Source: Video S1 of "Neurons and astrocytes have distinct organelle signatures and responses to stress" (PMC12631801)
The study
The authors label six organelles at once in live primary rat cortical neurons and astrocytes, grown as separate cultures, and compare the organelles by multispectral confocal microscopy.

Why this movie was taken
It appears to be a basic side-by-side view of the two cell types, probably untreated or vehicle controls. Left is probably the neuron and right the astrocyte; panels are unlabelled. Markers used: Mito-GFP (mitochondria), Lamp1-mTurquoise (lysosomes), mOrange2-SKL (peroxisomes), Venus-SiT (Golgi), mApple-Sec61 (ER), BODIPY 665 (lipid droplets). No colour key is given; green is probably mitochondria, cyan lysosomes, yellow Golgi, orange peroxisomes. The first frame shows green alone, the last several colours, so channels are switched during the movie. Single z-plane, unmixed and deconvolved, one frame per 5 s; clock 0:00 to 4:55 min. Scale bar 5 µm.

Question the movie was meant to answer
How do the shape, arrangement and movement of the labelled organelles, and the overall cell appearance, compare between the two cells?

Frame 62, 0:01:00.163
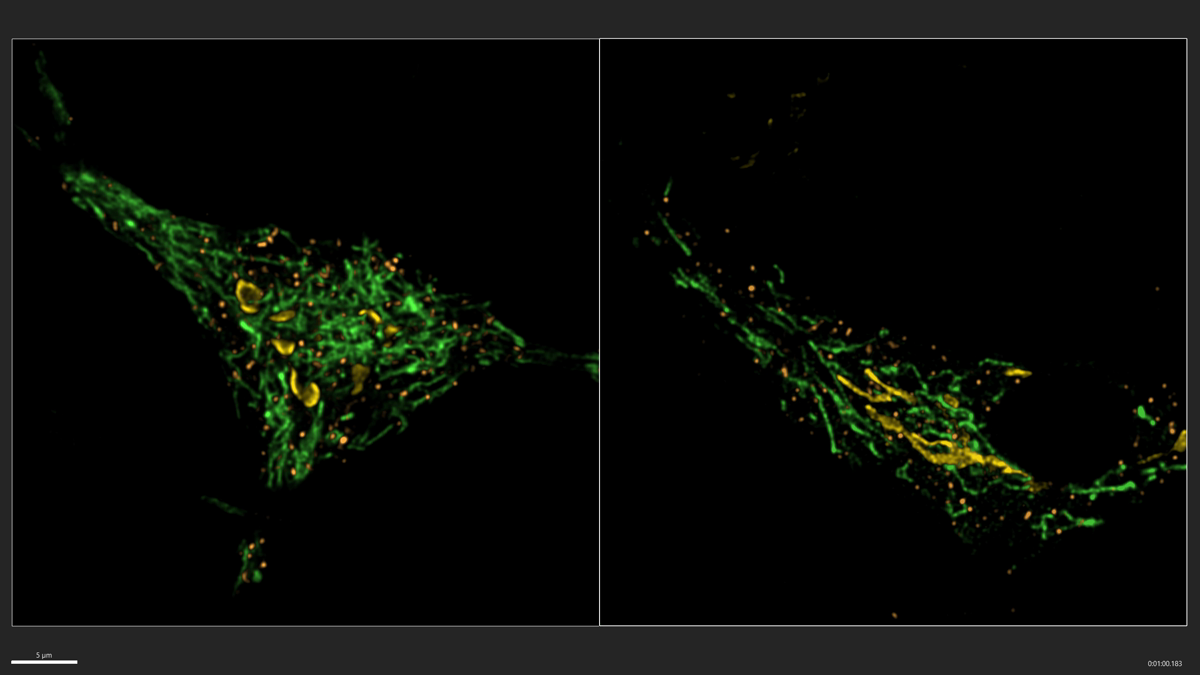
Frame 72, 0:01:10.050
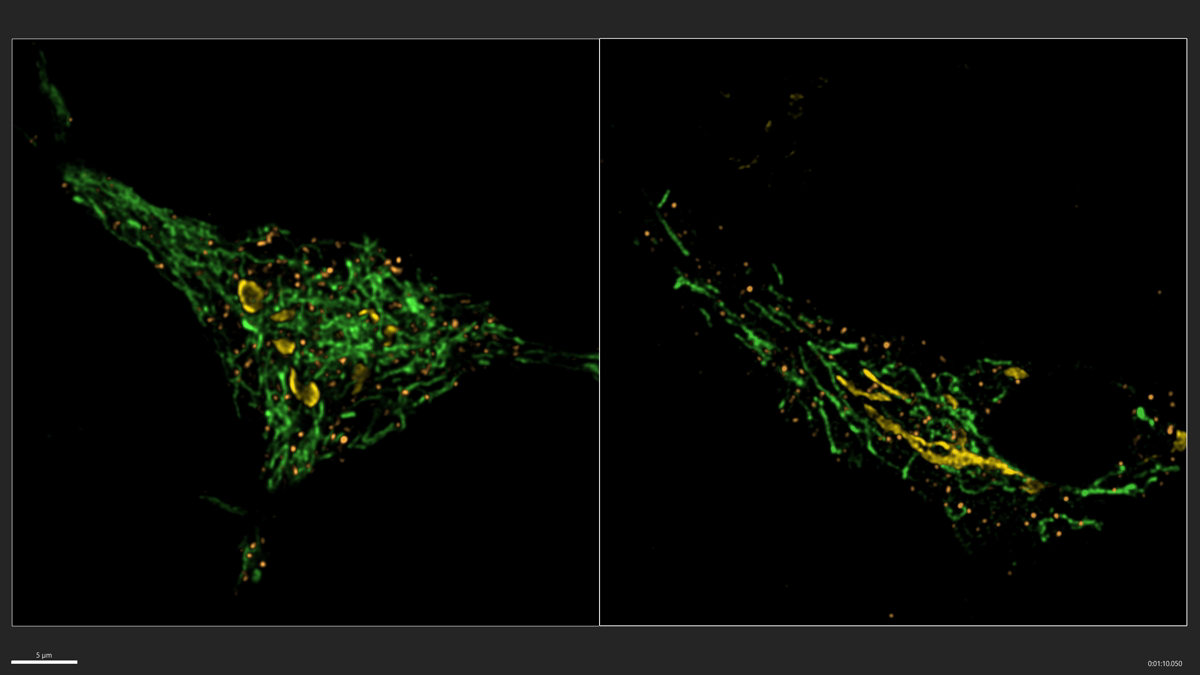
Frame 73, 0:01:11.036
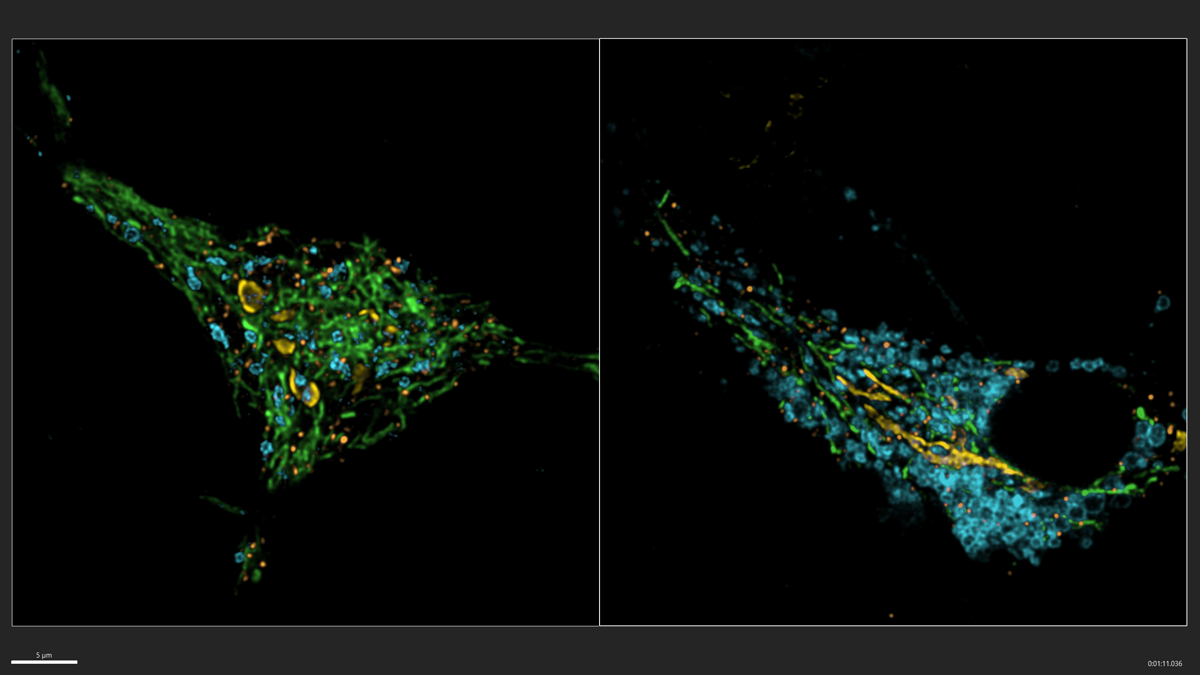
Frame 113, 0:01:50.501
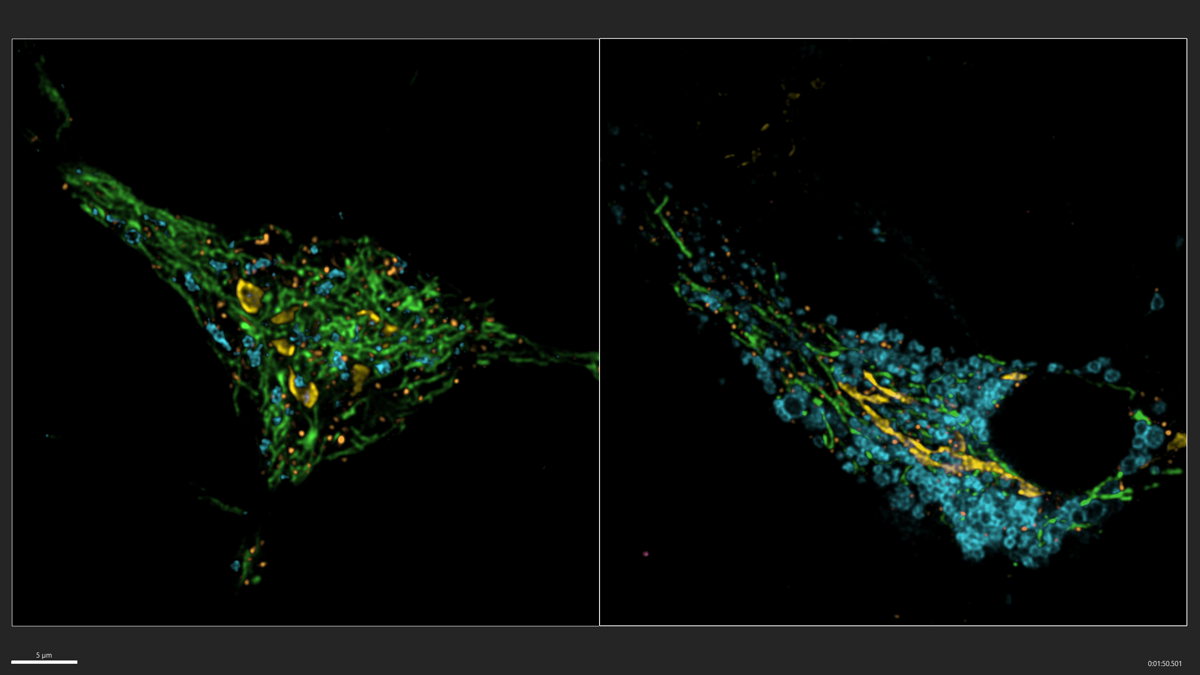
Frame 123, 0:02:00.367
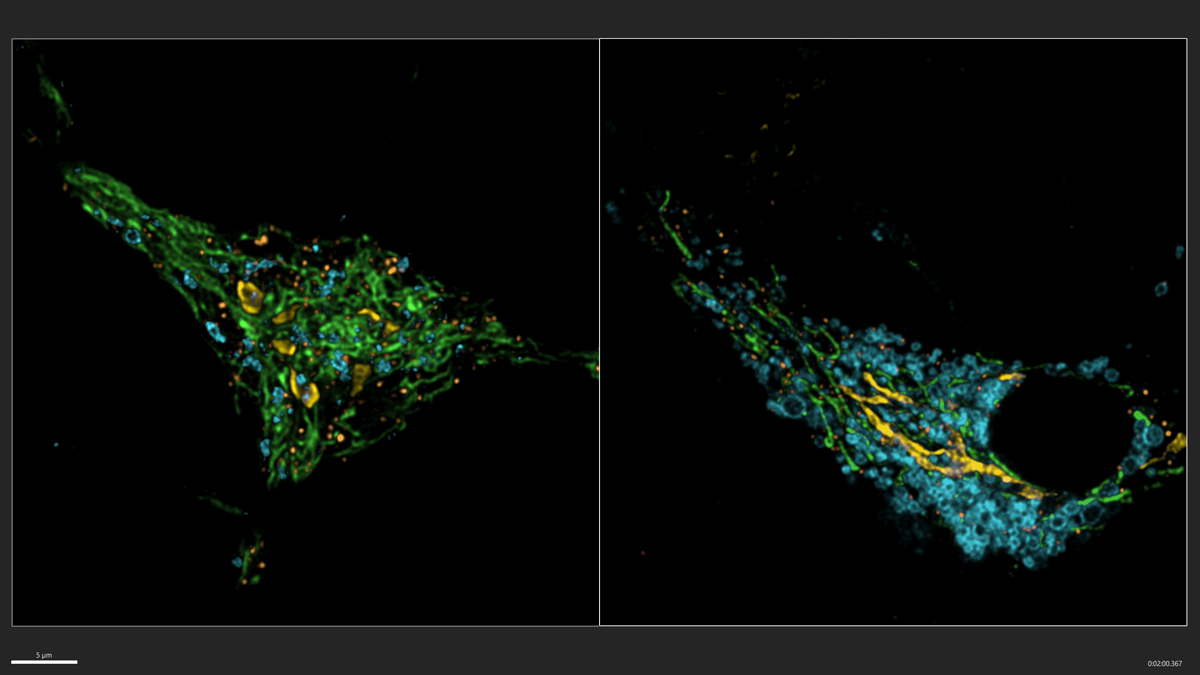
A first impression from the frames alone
Neuronal Mito-GFP dims across the cell and recovers, at least twice, while other organelles do not. Seen: fine tubules and the thin process nearly vanish around frames 37-43, recover in the same layout by about frame 55, and repeat this around frames 275-290 with recovery by frame 300. The notes also record a rise in the first 15 s and a weaker dip near 3:25, and frame 103 looks sparse too. Peroxisomes (first dip) and Golgi, lysosomes and peroxisomes (second dip) keep position and signal, and the astrocyte shows no such dips. Established: fragmentation or transport would not restore the same layout in seconds, and GFP fluorescence falls at low pH. Inference: either a cell-wide reversible change in the matrix environment, or fluctuation in the GFP excitation or unmixing during the neuron's recording. The panels are probably separate acquisitions, so the astrocyte is not a control for laser fluctuation. If biological, a cell-wide synchronous mitochondrial event in an unstressed neuron would be notable.

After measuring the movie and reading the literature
Neuron mitochondria fade together, probably an image-baseline shift
The green mitochondria in one cultured neuron appear to fade and return together, but across the whole cell bright and dim ones lose about the same amount, which fits a drifting image baseline better than truly dimmer mitochondria.

The cause could not be tested directly: background outside the cell is clipped to black and the raw spectra were not reachable. What follows rests on the shape of the change.

In this one neuron the mitochondria do seem to fade together and return. The summed green signal falls about 40% by frames 37-42, recovers by frame 72, stays nearly flat, falls about 37% at frames 285-290 and mostly recovers by frame 300. A weaker dip lies at frames 204-214, and the movie starts low. Soma, dendrite and neurites dim at the same 5-second steps. Tracked peroxisomes keep their brightness, Golgi and ER are steady where tested, and the astrocyte shows no such dips. The first reader's observation stands, except the sparse frame 103.

The form speaks against dimmer mitochondria. A quenched GFP or a weaker laser should cost every mitochondrion the same fraction. Instead, over the whole cell, bright and dim pixels lose about the same amount in 3 of 3 testable changes: slopes 1.00-1.04 with intercepts -16 to -27, and a shift fits much better than scaling. In simulated deconvolution, proportional drops kept their slope while a subtracted constant gave 1.00-1.12. The second neuron's smaller drifts look the same, with slopes 0.94-1.02 in 7 of 7 pairs. Fine tubules vanish because they are dimmer than the amount lost.

The most likely reading, about 70%, is a drifting baseline in the mitochondrial channel, enlarged by the fixed background subtraction in the Methods. Where the drift enters is inferred.

Several measurements do not help this reading. Within small regions the slope scatters from 0.71 to 1.46, and one neurite fits scaling better. Other channels show no clear matching offset. The lysosome marker, which shares the 458 nm laser, is unstable and sags at some frames near the second dip, so laser change is not excluded by it. And the drift appears in 2 of 2 neurons and 0 of 2 astrocytes, which a biological cause would also give; with so few cells, probably recorded separately, session and cell type cannot be told apart.

The parts of the paper I read do not report or plot this; Figures 1 and 5-7 were not opened. The nearest opened papers describe local redox and pH events and cell-wide calcium transients, neither a uniform subtraction. Practical lesson, limited to this file: thresholded mitochondrial area changed by about a third with the layout intact. The deposited raw data (S-BIAD1445) could decide, by asking whether background moves with the dips.

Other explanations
Reversible matrix change such as acidification quenching GFP, about 10%. For: synchrony across the cell, 2 of 2 neurons and 0 of 2 astrocytes, other organelles mostly steady. Against: quenching is proportional, whole-cell slope is about 1; EGFP's pKa near 6 (established) would need a large acidification. No pH or calcium sensor was imaged.
458-nm laser change, about 6%. For: GFP is driven mainly by 458 nm; the lysosome marker sharing it does sag at some frames near the second dip (f275-285), so it does not exclude this. Against: should be proportional; 267→287 shows no lysosome loss.
Focus drift, about 7%. For: could remove out-of-focus haze additively in a thick neuron. Against: peroxisomes keep brightness, 5-s frame correlation falls only from about 0.94 to 0.92, thin neurites lose at least as much, Definite Focus used.
Unmixing swap into another channel, about 4%. ER and Golgi flat; only faint orange rises.
Fragmentation, transport and irreversible bleaching do not fit the same layout and recovery. Held video frames do not explain changes spread over several independent time points. Remainder unknown.

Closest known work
PMC4802380 (opened, passages): spontaneous redox and pH events in neuronal mitochondria. Same: reversible matrix signals in neurons. Differs: single mitochondria or local clusters, dedicated sensors.
PMC6872662 (opened, passages): cell-wide synchronous mitochondrial calcium transients in cortical neurons, most 60 s or longer. Same: soma-dendrite synchrony, tens of seconds. Differs: calcium indicator, in vivo, no GFP dimming.
PMC3981180 (abstract only): matrix pH flashes are alkaline, opposite in direction.
Left as new: only an undescribed, mainly subtractive dimming in this file's processing; no biological novelty is established.

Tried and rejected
Registered pixel ratios: biased by regression to the mean and clipping, replaced by rank matching.
Isolated peroxisomes: too few, selection depends on green.
Apparent rise of peroxisomes and ER during dips: tracked peroxisomes and ER-dominant pixels show no clear rise.
Lysosomes as a 458-nm control: channel jumps by 15-20 units at frames unrelated to the dips and sags at f275-285; class-mask and codec effects not separated. Not relied on.
Right-hand process window returned zeros, so the reader's claim for that process rests on the frames viewed, not a measurement.

